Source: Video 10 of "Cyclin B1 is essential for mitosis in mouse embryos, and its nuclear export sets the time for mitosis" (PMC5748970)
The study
The authors image living preimplantation mouse embryos from a Cyclin B1 knockout line and inject mRNAs encoding wild-type or mutant Cyclin B1, to ask what the protein and its location in the cell do in the cell cycle. Embryos are genotyped after imaging.

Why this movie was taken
It tests a Cyclin B1 kept in the nucleus (export-deficient F146A mutant with an added nuclear localization signal, tagged with Venus). The embryo is Cyclin B1 −/− (label "-/-"). mRNAs for nuclear Cyclin B1–Venus and the chromatin marker H2B-RFP were injected into one blastomere at the two-cell stage; descendants of the other blastomere are uninjected and serve as internal control. Three panels: left, probably H2B-RFP; middle, probably nuclear Cyclin B1–Venus; right, fluorescence merged with transmitted light (green probably Venus, red probably H2B-RFP). The channel order is inferred from the images. Spinning-disk confocal, 63× objective. Printed clock in hours:minutes, 00:00 to 21:50; about 10 min between frames. No scale bar visible.

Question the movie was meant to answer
How do cells carrying nuclear Cyclin B1, and their chromosomes, behave over time compared with the uninjected cells of the same embryo?

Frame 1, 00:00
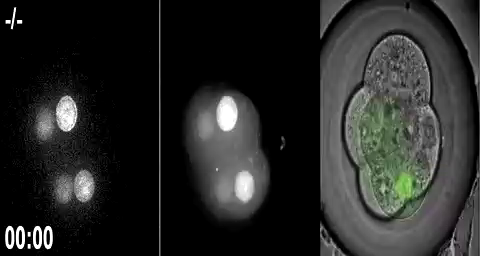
This is an early mouse embryo inside its zona pellucida, made of a few large blastomeres that divide without growing. Normally, Cyclin B1 builds up through interphase and activates CDK1. It shuttles through the nucleus but stays mostly cytoplasmic because export outpaces import. Around mitotic entry it accumulates in the nucleus, the chromosomes condense and the envelope breaks down, and its destruction by the APC/C then permits mitotic exit. Because this embryo cannot make its own Cyclin B1, maternal stores probably carried it through its first divisions. The experiment asks whether a Cyclin B1 held in the nucleus can restore mitosis, and whether having it there early changes when the cells enter.

At the start, the injected descendants are in interphase. H2B-RFP fills smooth, oval nuclei with textured, uncondensed chromatin and, in the sharpest one, a bright rim consistent with chromatin lining the envelope. The Venus signal is strongest in those same nuclei, so the mutant is localizing largely as designed, with a weaker haze across the cytoplasm. Two nuclei are sharp and two fainter ones blurred, probably lying at other depths, so the number of injected cells is uncertain. The blastomere at one end of the embryo lacks Venus and is probably an uninjected control. Nuclear Cyclin B1 therefore coexists with intact interphase nuclei; its presence alone has not yet triggered mitosis.

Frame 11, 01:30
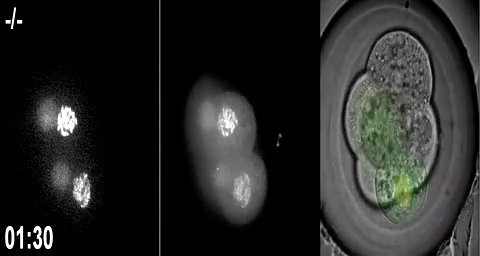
Two injected blastomeres have entered mitosis almost together. Until about 01:10 both nuclei stayed smooth and full of Venus, although by then the chromatin of one was already coarser, perhaps early prophase. By 01:30 H2B-RFP marks separate, condensed chromosomes in irregular clusters with no smooth nuclear outline, and Venus no longer fills the nuclear space. That redistribution implies envelope breakdown, which lets even an import-biased Cyclin B1 mix into the cytoplasm, where its haze looks somewhat stronger. The chromosomes have not formed a tight plate, so this is probably prometaphase.

The Venus left on the chromosomes could be Cyclin B1 bound to chromatin, as reported in other cells, or partly bleed-through from H2B-RFP. Bulk destruction is not evident, since the cytoplasmic signal persists.

Nuclear Cyclin B1 is thus compatible with mitotic entry in this knockout, though residual maternal protein could contribute. The two blurred nuclei remain diffuse, and uninjected cells lack a chromatin marker, so neither group's timing can be compared.

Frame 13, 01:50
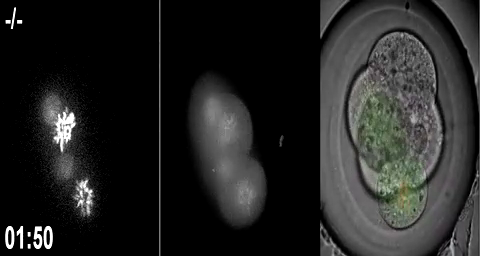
The two mitotic blastomeres remain in prometaphase, probably with spindle microtubules capturing chromosomes and working them toward the equator. H2B-RFP shows the compact clusters opening into looser rosettes with arms splayed outward, as expected if centromeres are drawn inward while arms are pushed out. One set looked like a narrow band at 01:40 but was an open cluster again by 01:50, so it has probably tilted or is still rearranging. Neither set has separated into two.

Venus on the chromosomes falls by about a third over these 20 minutes while H2B-RFP stays bright, so bleed-through cannot explain most of the chromosomal signal; some still stands out above the cytoplasm at 01:50. The mutant is probably chromatin-associated and partly lost from there. The cytoplasmic haze also drops, by about a fifth to a quarter in both cells, while the two interphase nuclei lose only about a tenth. Slow destruction may therefore already have begun before the chromosomes separate, although cell movement through focus could contribute.

The two blurred H2B-RFP nuclei remain diffuse, with no visible mitotic entry.

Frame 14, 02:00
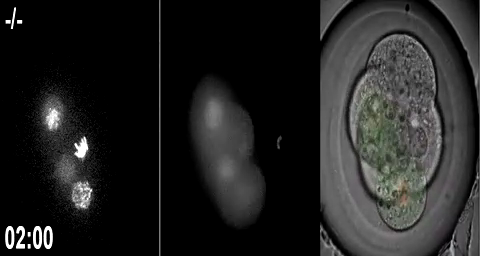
The upper injected blastomere has almost certainly entered anaphase. Its single chromosome cluster at 01:50 is replaced by two H2B-RFP masses on opposite sides of its former position, and one has finger-like arms trailing back toward its partner, as expected when spindle fibres pull sister chromatids by their centromeres. The other mass overlaps a blurred nucleus, but that nucleus's haze persists around it, so condensation of that nucleus is less likely.

In the lower blastomere, chromosomes now form a rounded, speckled disc, perhaps a plate or one anaphase set viewed along the spindle axis; segregation there is unresolved.

Cytoplasmic Venus dims in both mitotic blastomeres while the two blurred nuclei retain theirs, favouring cell-specific destruction over bleaching. The APC/C is probably degrading the nuclear mutant along with securin, which frees separase to cut cohesin. Forced nuclear localization therefore does not prevent cyclin loss or chromosome separation here. No cleavage furrow is clear yet.

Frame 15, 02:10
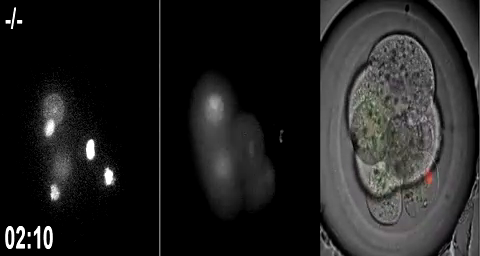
Both injected mitotic blastomeres have now separated their chromosomes, and the lower one is cleaving. Its chromosome disc has become two H2B-RFP masses, one in each of two lobes divided by a new cleft. The disc was therefore probably a metaphase plate or very early anaphase seen nearly end-on, and the spindle must then have tilted as it elongated. The upper pair has moved farther apart and lost its trailing arms, forming smooth, dense masses typical of late anaphase or telophase. Falling CDK1 activity probably lets the central spindle and RhoA drive an actomyosin furrow. No lagging chromosome or bridge is visible, though small errors could be missed.

Venus is dim in the clearly visible daughters but remains concentrated in the two blurred nuclei, strengthening the case for cell-specific destruction. The upper of these is now clearly separate from the anaphase mass, confirming that it remains in interphase. Nuclear Cyclin B1 thus permits mitotic exit here, while the injected cells are not all synchronous.

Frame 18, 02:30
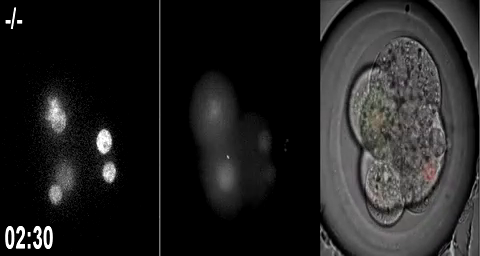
The four daughter sets are rebuilding interphase nuclei while a third injected blastomere enters mitosis. In the daughters, the dense H2B-RFP masses swell within 20 minutes into smooth, speckled ovals, as expected when falling CDK1 activity and phosphatases let chromatin decondense and the envelope reseal. No micronuclei or bridges are visible. A faint Venus signal marks the nucleus of one daughter, probably from renewed import of remaining or newly made mutant, though H2B-RFP bleed-through could contribute.

In the upper late cell, H2B-RFP is still rounded but coarser at 02:20, then becomes a brighter, irregular cluster at 02:30, overlapping a daughter nucleus. Venus loses its sharp nuclear concentration there and spreads through the cytoplasm, so its envelope has probably just broken down. The cytoplasmic signal persists, indicating redistribution rather than destruction. The lower late nucleus stays diffuse and Venus-rich, still in interphase, so entry is staggered even among cells carrying the same mutant.

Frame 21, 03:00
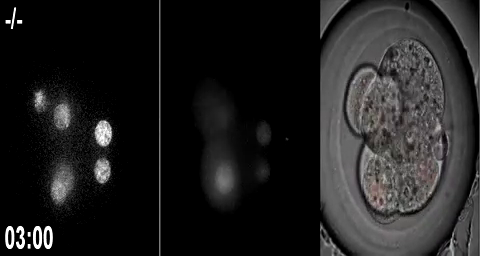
The third injected blastomere is probably leaving mitosis. Its Venus signal holds through 02:40, then fades across the whole cell by 03:00, while the lower late cell keeps its Venus-rich nucleus. That again points to APC/C-driven destruction timed by each cell, about 20-30 minutes after envelope breakdown. H2B-RFP goes from a loose cluster to a narrow bar with a fainter patch at 02:50, then to a compact mass well away from the neighbouring daughter nucleus. This fits anaphase, but the partner set is not identifiable and may lie behind that nucleus or out of focus. The rounded outlines overlapping there could be new daughters or cells stacked in depth.

The four earlier daughters continue into interphase, their nuclei enlarging as chromatin decondenses. Faint Venus now marks both nuclei of the right-hand pair. Because bright mitotic chromosomes lost Venus earlier, renewed import of the mutant is likelier than bleed-through. The lower late nucleus remains diffuse, with no sign of mitotic entry.

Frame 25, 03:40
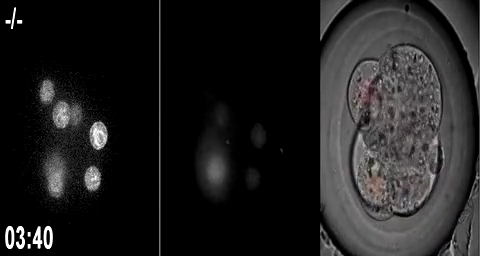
The third injected blastomere has completed chromosome segregation and is rebuilding two interphase nuclei. The missing partner set, unidentifiable at 03:00, emerges from behind an older daughter nucleus at 03:10 as a fainter H2B-RFP body. By 03:40 the compact mass and its partner are both smooth ovals, the former visibly swollen, consistent with envelope reformation and chromatin decondensation. No bridge or micronucleus is visible, although the partner is blurred by depth. The overlapping rounded outlines become less distinct, perhaps as cells relax from mitotic rounding, but cytokinesis is not directly resolved.

Venus haze around this division fades further, as expected if APC/C activity persists into early G1. Faint Venus now also marks the older daughter nucleus beside the new ones, supporting renewed import. In the right-hand pair, chromatin forms a bright rim and internal folds, probably around nucleolar precursor bodies, indicating established interphase.

The lower late nucleus stays diffuse and Venus-rich: high nuclear Cyclin B1 alone still does not trigger mitosis there, over two hours after the first cells entered.

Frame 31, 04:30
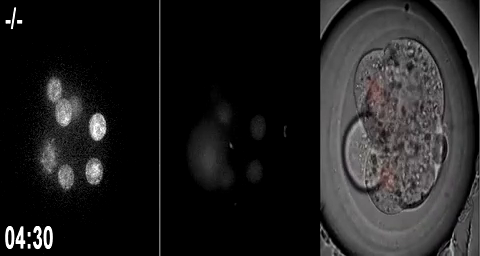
The last visible injected blastomere has now entered mitosis, about three hours after the first two. Until 04:10 Venus stayed concentrated in its nucleus. By 04:20 that peak has fallen by half, and at 04:30 haze fills the cell but a modest central excess remains over the chromosomes. This is consistent with envelope breakdown letting the import-biased mutant mix into the cytoplasm while some stays associated with chromatin, as in the first two cells. The haze itself barely changes and the total signal falls only about a fifth, so redistribution explains most of the lost peak and bulk destruction has not clearly begun. H2B-RFP changes from a diffuse haze to a coarse, ragged cluster, probably prometaphase chromosomes.

The cell also rounds up, bulging from the embryo as a smooth dome from 04:20. Mitotic cortical actomyosin tension probably drives this, perhaps helped by weaker adhesion to neighbours.

This cell's long delay with Venus-rich chromatin suggests that the timing of entry also depends on other controls, such as DNA replication status or the Wee1/Cdc25 balance. Its older neighbour and the other daughters stay in interphase, with smooth nuclei, folded chromatin and faint Venus.

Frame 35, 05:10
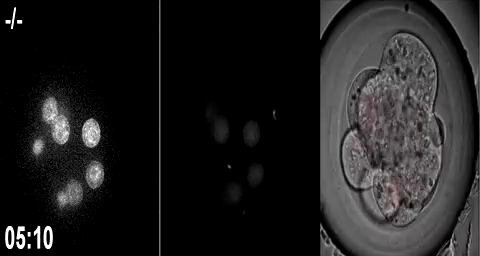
The last visible injected blastomere has segregated its chromosomes and divided. H2B-RFP marks a ragged prometaphase cluster at 04:40, a tighter but still irregular one at 04:50, then two well-separated compact masses at 05:00, when a furrow already indents the rounded cell. By 05:10 each mass lies in its own lobe, one beside an older interphase nucleus, and both remain dense, probably in telophase. No bridge is visible.

Total Venus in the cell falls by about a third between 04:40 and 04:50, while the chromosomes are still one cluster, then is almost gone by 05:00. Destruction therefore probably begins just before segregation and finishes with it, as expected if the spindle checkpoint held back the APC/C until kinetochores attached; cyclin and securin are then degraded before separase cuts cohesin. Envelope breakdown to anaphase took roughly 30-40 minutes, similar to the first two cells, so this cell's delay lay before mitotic entry.

The embryo also changes outline by 05:10, with the uninjected end bulging above a constriction. That could be cell rounding, division or displacement by the cleaving neighbour; without a chromatin marker, it cannot be called mitosis.

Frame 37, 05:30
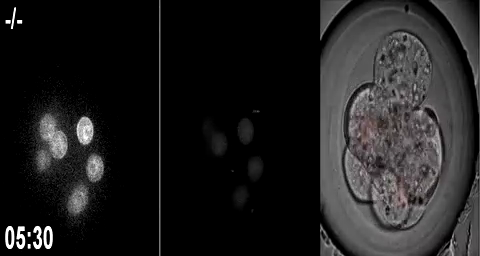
The last injected blastomere to divide is completing mitotic exit: its daughters are turning compact chromosome masses back into interphase nuclei. In the left daughter, H2B-RFP spreads from a small, dense body into a larger, dimmer oval by 05:30, as expected when chromatin decondenses and a new envelope imports protein. Its sister expands too, but overlaps the older nucleus beside it so completely that the two now look like one elongated body. That is probably stacking in depth, not fusion. Venus remains faint in older daughter nuclei but is not evident in the new left one, consistent with recent destruction of the mutant and little reaccumulation so far.

At the uninjected end, the neck tightens and the bulge becomes a smooth dome, much like this cell's outline at the start of the movie. No furrow crosses it and no second unlabelled daughter appears; the shoulder swelling below it on the left contains H2B-RFP nuclei and so belongs to injected cells. Rounding, or a shift of position as the neighbouring injected cell cleaves, therefore explains the shape better than division of the uninjected blastomere.

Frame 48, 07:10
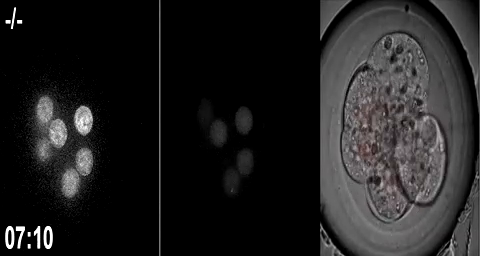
The injected daughters are spending this interval in interphase, their nuclei enclosed and active rather than preparing to divide. H2B-RFP shows smooth ovals with fine internal folds, and rings around pale centres in several nuclei fit chromatin wrapped around nucleolar precursor bodies. Venus is still faint but rises by roughly a quarter to a third in the best-focused daughter nuclei while their H2B-RFP stays level, so synthesis and import of the mutant slightly outpace its loss. It is still not evident in the last-divided left nucleus, which has had less time to reaccumulate it or lies deeper.

The elongated body formed by the last-divided sister and its older neighbour looks two-lobed around 06:30, then is a single compact oval by 07:10. One nucleus probably moved behind the other or out of focus, supporting stacking rather than fusion.

The uninjected end blastomere settles back against its neighbours as its neck broadens, probably through falling cortical tension and renewed adhesion. No second daughter is clear. After 06:50 an apparently unmarked cell on the right flank bulges sharply while nearby injected nuclei shift inward; rounding, division and displacement all remain possible.

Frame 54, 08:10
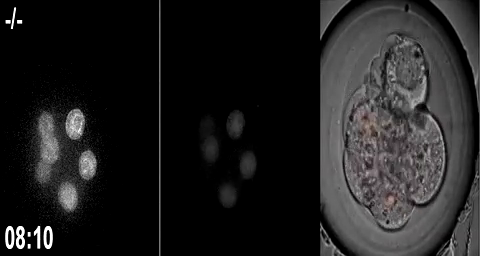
The injected daughters remain in interphase while the uninjected end of the embryo changes abruptly. H2B-RFP keeps its smooth ovals, rims and internal folds, with no condensation. Venus keeps creeping up in most daughter nuclei at steady H2B-RFP, so the mutant is slowly reaccumulating, though it stays far below its level before the first divisions. The nuclei shift together as cells rearrange: three line up along the left flank, and the bottom one draws away from its neighbour. A blurred partner appears behind the bottom nucleus from 07:20 to about 07:50, then is lost again, further supporting stacking in depth.

The end blastomere narrows and becomes angular by 07:50, then breaks into a smaller, granular sphere with rounded fragments beside it by 08:00. Fragmentation and shrinkage of a failing cell, perhaps with apoptotic blebbing, seem possible, as does a violent but reversible cortical contraction; clean cleavage looks less likely, though uneven division is not excluded. If it is degenerating, Cyclin B1 loss, handling or imaging could contribute. The right-flank bulge settles back, so no division is evident there.

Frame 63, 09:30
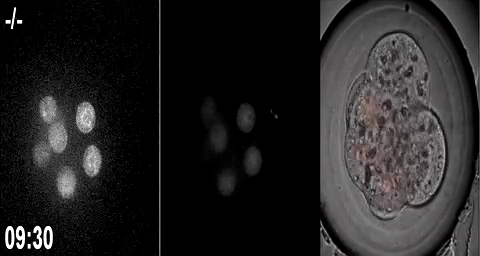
The uninjected end blastomere recovers its shape, so fragmentation into a dying cell now looks wrong. Its irregular fragments are no longer evident by 08:40, when it forms a smooth sphere. The sphere then enlarges, and by 09:30 it flattens back onto its neighbours across a broad contact. Temporary cortical contraction and blebbing, followed by relaxation and renewed adhesion, would explain this. Shift through the focal plane could exaggerate the size change, and an unusual division is not excluded, but no second daughter is clear. Dark granules stand out across injected and uninjected cells alike; because focus may have changed, they are not good evidence of damage.

The injected daughters stay in interphase: H2B-RFP still marks smooth ovals with textured chromatin, with no condensation. The left-flank nuclei separate by 09:30, resolving their overlap as distinct nuclei. Venus levels off in the best-focused nuclei at about one and a half times its 05:30 value, still well below the first-cycle level. The mutant has thus recovered partway and then reached a plateau, perhaps because the injected mRNA is declining or turnover now balances synthesis.

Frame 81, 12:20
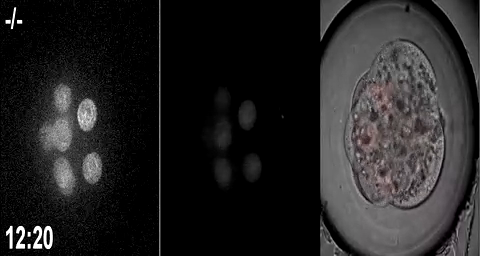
The embryo is compacting: over nearly three hours its blastomeres draw together into a smoother, more unified mass. The deep notch between the uninjected end cell and the right flank steadily shallows, and by 12:20 both lie almost flush, with only small indentations left. In mouse embryos, E-cadherin adhesion and actomyosin tension on the outer surfaces drive this flattening, and probably do so here. The uninjected end cell takes part, which further weakens my idea that it was dying. Neither group therefore needs to be dividing to change shape together.

The injected daughters stay in interphase: H2B-RFP keeps smooth ovals with chromatin rims and rings around pale centres. Their nuclei crowd along the left flank; two overlap, and the lower one looks longer, perhaps because a second nucleus lies behind it. Venus has passed its plateau and drifts down, by about a sixth in the sharpest nucleus, as expected if injected mRNA is running out, though bleaching could add. About ten hours after the first divisions, this could still be an ordinary if slow cycle, so arrest cannot yet be inferred.

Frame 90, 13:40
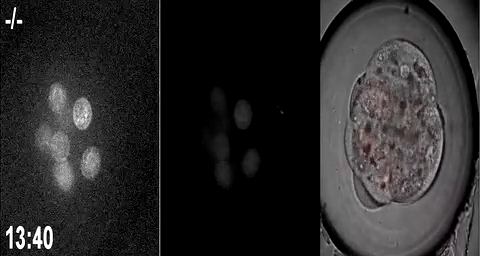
The injected daughters remain in interphase, now about 11.5 hours after the first anaphases. H2B-RFP still shows smooth nuclear outlines, rims and internal folds, with no condensation, and Venus stays faint without a pre-mitotic rise. With four injected cells at the start of the movie, these eight daughters are in the cycle that normally belongs to the 16-cell stage. In wild-type embryos the 16-cell stage lasts about 5.5 hours, after a fourth wave of cleavages spread over about 4 hours (PMC8096435). This interphase is therefore on the long side, but arrest still cannot be inferred. The overlapping left-flank pair gradually resolves into a sharp nucleus and a blurred one behind it, while the lowest nucleus moves up against them. It also becomes shorter, so its earlier elongation probably reflected tilt or stacking.

Compaction is no longer advancing uniformly. The notch between the uninjected end cell and the right flank deepens again around 13:30, suggesting a local shift in cortical tension or adhesion. The end cell also shows a pale, round inclusion, possibly a vacuole, but no division. From about 12:50 a smooth, granule-free crescent widens beside the lower injected cells. It may be a bleb, an organelle-poor cell edge or a fluid-filled gap; it has no H2B-RFP signal to suggest a new daughter.

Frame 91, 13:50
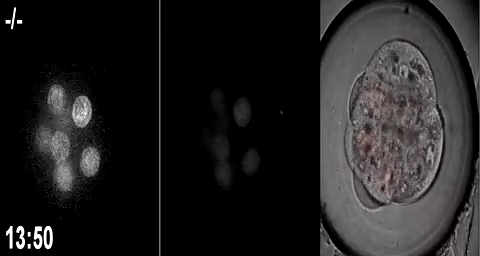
The injected daughters stay in interphase over these ten minutes, with no step toward mitosis. H2B-RFP still marks the same six visible nuclei, all with smooth outlines; the sharpest keeps its chromatin rim and fine internal texture. Their crisper look comes from a drop in background across that whole channel, so it should not be read as condensation. Venus remains faintly nuclear at about the same level, so the mutant's synthesis and loss still appear roughly balanced.

The embryo's shape also holds. The uninjected end cell keeps its pale inclusion and its notch against the right flank, and the granule-free crescent beside the lower injected cells neither grows nor retracts. That persistence makes a rapidly cycling bleb less likely than a stable organelle-poor edge or a fluid-filled gap, though ten minutes is a short test.

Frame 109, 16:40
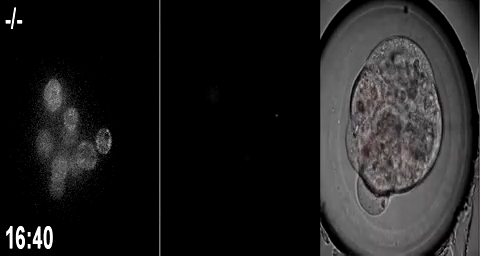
Three injected cells go through a second mitosis, so interphase arrest is ruled out for them. H2B-RFP coarsens in a left-flank nucleus by 14:20. By 14:50 that cell and the one below it have condensed chromosomes, while the sharp upper nucleus is in thread-like prophase. The first has segregated by 15:00 and the second by 15:10; the third holds a plate-like set at 15:20 and two well-separated masses at 15:30. Its daughters have smooth, chromatin-rimmed nuclei by 16:40. No bridge is visible, though one lower daughter may be hidden. Three other nuclei stay in interphase.

This comes about 13 hours after the first anaphases, with Venus falling rather than rising. What remains still behaves like a mitotic cyclin: it drops in the first two cells as their envelopes break down and is gone after segregation, and in the third it stays on the chromosomes until 15:20 and is undetectable at 15:30. In early mouse embryos Cyclin B1 is reported to be critical for mitotic entry (PMC7265243), so a little mutant probably suffices, though residual maternal protein or other cyclins may help. Venus later nearly vanishes from undivided nuclei too, as their H2B-RFP also dims, so mRNA decline, bleaching or focus must contribute.

Compaction resumes and the right notch smooths out. The granule-free crescent becomes a rounded, membrane-bound protrusion as the lower cell segregates its chromosomes beside it, so it may be part of that cell rounding up to cleave; a large bleb is also possible, a simple fluid gap unlikely.

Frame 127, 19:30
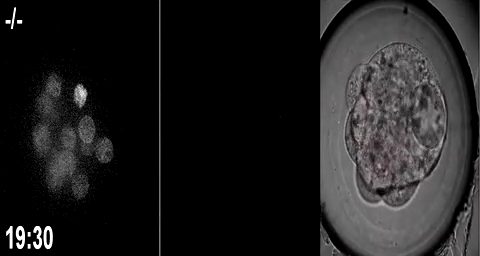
The second round of injected divisions continues, now with a late straggler. The blurred nucleus beside the sharp right one becomes a condensed cluster at 16:50 and two compact H2B-RFP masses at 17:10; by 18:00 both are interphase nuclei, one inside a newly protruding basal lobe. Another compact mass appears near the upper nucleus at 17:30 and decondenses, so it is probably a daughter whose partner is hidden. The upper nucleus coarsens by 18:30 and holds splayed, fully condensed chromosomes at 18:50-19:00. At 19:10 they have split into two parallel sets, caught in anaphase; by 19:30 one is a dense, bright mass and its partner, farther toward the embryo's edge and dimmer through blur, is already decondensing.

That nucleus keeps barely visible Venus until 18:30 and has lost it from 18:40, when its chromatin is in coarse, bright clumps, consistent with dispersal at envelope breakdown. Anaphase follows about 30 minutes later, much as in the first round, so the little mutant left does not visibly slow mitosis. Other cyclins or residual maternal Cyclin B1 remain possible contributors.

The embryo becomes knobbly as cells round or divide. On the uninjected right flank, a large rounded outline with a pale centre emerges, perhaps a vacuole or early cavity; without H2B-RFP, the state of that cell cannot be judged.

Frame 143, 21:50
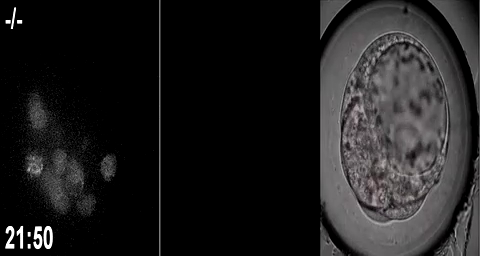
A large fluid space opens on the uninjected flank and expands within about two hours to fill most of it, as in blastocyst formation. It is too large and fast-growing to be a mitotic cell. In a normal blastocyst, outer cells pump sodium inward with Na/K-ATPase, water follows, and tight junctions hold the fluid between cells. Here the space could equally be a giant vacuole inside an undivided uninjected blastomere: mouse embryos that fail every cleavage still swell on schedule by filling vacuoles that can grow to blastocoel size (PMC8096435). Granular cytoplasm forms a crescent around it, which could be a flattened, trophectoderm-like layer or the rim of that cell, and injected nuclei crowd to the opposite side. The fluid program therefore goes ahead in the part of the embryo without injected Cyclin B1.

The late straggler's dense H2B-RFP mass swells into a textured nucleus by 19:50, supporting mitotic exit. It and a neighbour then shrink and fade after 20:40; cavity growth probably displaces them out of focus, though death is not excluded.

The left-flank nucleus coarsens around 21:30-21:40 and is bright, compact and ragged by 21:50, so it is probably entering mitosis. It can be followed as one interphase nucleus since the last cell divided at 05:00, so this is most likely its second mitosis, about 17 hours later, rather than a third. Venus is undetectable, so other cyclins or trace Cyclin B1 may be supporting entry.

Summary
Cyclin B1 activates CDK1 to drive mitotic entry, and its APC/C-dependent destruction permits exit. In this knockout embryo, the four visible injected blastomeres begin in interphase with the mutant concentrated in their nuclei. Two enter mitosis by 01:30, a third around 02:30 and the last around 04:20-04:30. In each, Venus disperses at probable envelope breakdown; where it can be resolved, some stays on the chromosomes. It begins to fall shortly before chromosome separation and is largely lost with it, while H2B-RFP shows two sets separating and rebuilding nuclei, finished by about 05:30. Venus then returns to most daughter nuclei, rising to about one and a half times its 05:30 level by 09:00, before declining.

The daughters stay in interphase for many hours. The embryo compacts, most clearly by 12:20. Second divisions run from about 14:20 to 19:50, with Venus faint and falling. The last-divided left daughter begins what is probably its second mitosis only at 21:50. The uninjected end blastomere rounds, contracts, blebs and recovers between about 05:10 and 09:30, without a clear second daughter. From about 19:20 a large fluid space expands on the uninjected side, either a blastocyst cavity or a giant vacuole.

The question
Partly. Cells carrying nuclear Cyclin B1 enter mitosis, separate chromosomes without visible bridges, destroy the mutant and divide again (01:30-02:30, 04:20-05:30, 14:20-19:50). Keeping most of the protein nuclear therefore does not block these steps.

The uninjected side gives the contrast. No uninjected cell clearly divides in nearly 22 hours, and the end cell is still large at 12:20, while most injected daughters enter mitosis again. Another knockout embryo of the study (Video 9) looks alike: its unlabelled half stays one large cell with a visible intact nucleus for at least 14 hours while labelled cells divide. Cyclin B1 is reported to be critical for mitotic entry in early mouse embryos (PMC7265243). Together this suggests that the uninjected cells are arrested before mitosis and that the mutant restores division. But these cells lack H2B-RFP here, and some may lie out of focus, so their chromosomes cannot be compared. Without wild-type Cyclin B1 or H2B-RFP-only cells timed from the same starting point, the movie cannot show rescue efficiency or whether nuclear Cyclin B1 makes cells enter too early, and subtle segregation errors could be missed.

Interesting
Injected cells divide again with little Venus (14:20-19:30). If uninjected cells are arrested, trace mutant is likelier than other cyclins alone, and a low Cyclin B1 threshold would explain it. The straggler that loses its last visible Venus by 18:40 still reaches anaphase about 30 minutes later. The timing is clear, the cause is not. Calibrated Venus imaging, H2B-RFP-only controls and induced degradation of the mutant after the first division would test it.

A large fluid space opens where uninjected cells lay (19:20-21:50). Fluid accumulation may follow developmental time rather than completed divisions, as in mouse embryos that fail cytokinesis and fill vacuoles instead (PMC8096435). I am fairly confident it holds fluid, but not whether it lies between cells or inside an arrested blastomere. Membrane and ZO-1 imaging in three dimensions, plus Na/K-ATPase inhibition, would distinguish these.

Cells with the same mutant enter mitosis at very different times: the last is three hours behind the first despite Venus-rich chromatin, and one of its daughters waits about 17 hours for its next mitosis, against about 13 for the earliest. Incomplete replication, Wee1 inhibition of CDK1 or too little remaining Cyclin B1 could hold cells back. The delays are clear, but the mechanism is a guess; a PCNA reporter, CDK1 sensor and Wee1 inhibitor would test it.

